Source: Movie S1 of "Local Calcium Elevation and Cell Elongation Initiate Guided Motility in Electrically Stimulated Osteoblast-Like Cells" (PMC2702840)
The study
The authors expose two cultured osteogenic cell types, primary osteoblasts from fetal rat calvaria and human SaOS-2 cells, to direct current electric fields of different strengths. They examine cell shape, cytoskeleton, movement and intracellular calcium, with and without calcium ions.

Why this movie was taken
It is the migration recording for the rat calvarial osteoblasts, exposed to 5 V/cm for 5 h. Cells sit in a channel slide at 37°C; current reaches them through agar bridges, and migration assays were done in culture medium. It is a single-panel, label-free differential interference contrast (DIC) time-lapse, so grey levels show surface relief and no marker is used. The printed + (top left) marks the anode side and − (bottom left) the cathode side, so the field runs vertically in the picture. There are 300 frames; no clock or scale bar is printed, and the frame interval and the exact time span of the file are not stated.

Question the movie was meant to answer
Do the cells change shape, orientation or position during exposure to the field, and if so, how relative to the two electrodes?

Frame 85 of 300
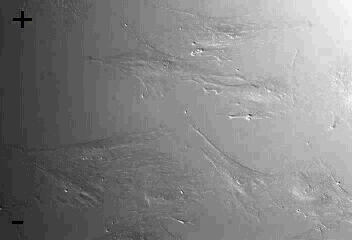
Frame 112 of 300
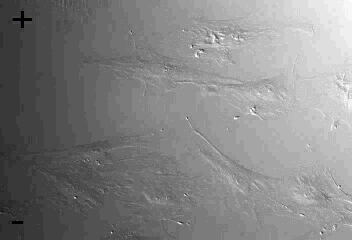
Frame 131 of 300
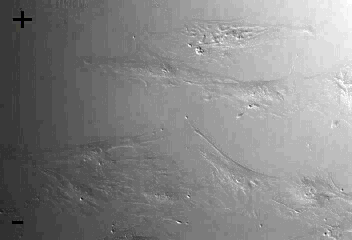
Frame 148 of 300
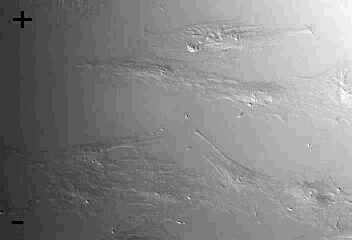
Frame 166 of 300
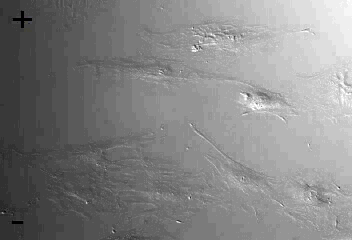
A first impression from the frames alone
A small, possibly anucleate piece moves toward the anode while whole cells move, if at all, toward the cathode. Seen: a narrow spindle with refractile knots, a remnant of a longer margin, bends into a triangle (94-112). It breaks from a stranded tip and shifts anodeward until it merges with the neighbour by about 148. No followed cell body shows a sustained anodal move. Established: in fish keratocytes, whole cells and cell fragments have been reported to move to opposite electrodes because competing pathways set their direction. Inference: an osteoblast fragment or thinly tethered piece of cytoplasm might likewise read the field with opposite sign. The simpler reading is passive recoil into the parent after the outer arm tears free, and the slow shift before the tear does not exclude steady tension.

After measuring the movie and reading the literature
Torn-looking cell piece is its cell's retracting edge
In one event, a small bright sliver that seems to move by itself toward the positive electrode is most likely its own cell's edge being drawn back into the cell body, so it gives no sign that pieces of a cell read the electric field differently from whole cells.

Limits first: this is one event, without nuclear or membrane label and without a field-off or reversed-field recording. Whether the piece lacks a nucleus, and whether the field drives it, cannot be tested here.

The movement is real. After drift correction the knot travels about 19 px toward the anode between frames 1 and 144, slowly at first, at 0.2-0.3 px per frame between 77 and 108, and then stops at the cell body. But in the opening frames the spindle is the cathode-facing border of the upper group's right cell, over a sheet reaching its body. The border shortens and thins until it looks like a sliver. About two thirds of the shift comes before the left arm gives way, so the stated order, break and then shift, is wrong. The break coincides with background steps at frames 109 and 112, which prevent a clean recoil test; tip and knot do not visibly spring apart.

Edge retraction fits best. The middle leads while both ends lag, so the strand forms a triangle aimed at the body. The body's bright band moves about 4 px anodeward during the fast phase. The gap between strand and body carries more texture than open ground in most comparisons, though the margin is small against ground to the left in frames 60-70, and ground just below is contaminated at 104-112. The stranded tip appears to be drawn into the same cell as it rounds to divide.

The most useful check is direction. In the same movie, the central cell's anode-facing beaded tip creeps 9 px toward the cathode, toward its own cell. Two of two peripheral remnants tracked thus move toward their own bodies, in opposite field directions. That needs no field sensing.

A field contribution remains possible. The source paper reports anodal contraction of calvarial cells within minutes. In S5 one cathode-side margin moves 9-13 px anodeward in three field-on spans, of which 1-3 px is shared by other regions in the first two; its neighbour's anode-facing margin moves only -2 to +3 px.

Inward movement of edge-parallel actin arcs and stress-fibre-dependent rear retraction are established. The keratocyte fragment paper was not found. Seen: origin, path, geometry, stop. Inferred: continuity and actomyosin tension. Opposite field sensing by a fragment is not supported; nothing new is left beyond one ordinary retraction.

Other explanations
Rivals overlap with the best explanation, so figures do not sum to 100.
1. Field-driven anodal contraction of the still-attached margin, as the paper describes (about 20% that it contributes). For: in S5 one cathode margin moves y 130-118, 116-103 and 110-101 in (parts of) 3 of 3 field-on spans. Against: those figures are not drift-corrected, and other cell regions move 1-3 px the same way in spans 1-2, so perhaps 7-11 px is real. The neighbouring cell's anode margin moves -2, +3, +3 px in those spans, so margins do not all go anodeward. The paper's effect occurs within minutes; ours spans nearly half the movie. The central cell's tip moves cathodeward.
2. Passive recoil after the tear as sole cause (about 3%). Against: about 65% of the shift comes first; tip and knot do not spring apart. The stage steps blur any small jump.
3. Autonomous fragment steering to the anode (about 2%). For: direction is anodeward. Against: origin as the cell's border, triangle, stop at the body, opposite-going tip in the same movie, one event.
4. Stage movement or fluid drag (under 2%). Against: steps are cathodeward; ends lag.
5. Parent lamella advancing over the strand (about 10% contribution). For: faint edges appear cathodeward of the knot after 112. Against: the knot itself moves relative to background.

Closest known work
PMC2702840 (source, opened in full): nearest. Same: calvarial osteoblasts, attached cytoplasm displaced anodeward against cathodal migration. Differs: whole-cell margins within minutes of onset, not one late strand. Left as new: nothing beyond one undescribed example of edge retraction.
PMC3718327 (opened, passages): stress-fibre review; transverse arcs parallel to the edge move toward the nucleus, and stress fibres serve trailing-edge retraction. Same: edge-parallel bundle moving inward. Differs: no field; our bundle type is unidentified.
PMC6920109 (opened, passages): human osteoblasts migrate to the anode in DC fields; no fragment work in the passages searched.
PMC6036678 (opened, passages): electrotaxis review; no fragment work in the passages searched.
The fish keratocyte fragment study named by the first reader was not found in four searches and remains an untested lead.

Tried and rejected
Speed jump at the break: unusable because of stage steps at 109 and 112 and a tracker peak switch. Stage drift or flow: wrong direction. Separate cell: argued against by origin as the border. S5 as proof that edges move toward their own bodies: weakened; the lower cell's anode margin goes from about 179 to 200 px over the movie, but uncorrected for drift and only -2, +3, +3 px within field-on spans, so the same-movie tip is used instead. That tip's tracker jumps to the process after frame 160; only 36-156 is used. Free pieces in S2, S5, S6: none recognised in sampled frames. No um or time conversion: S1 has no scale or clock.

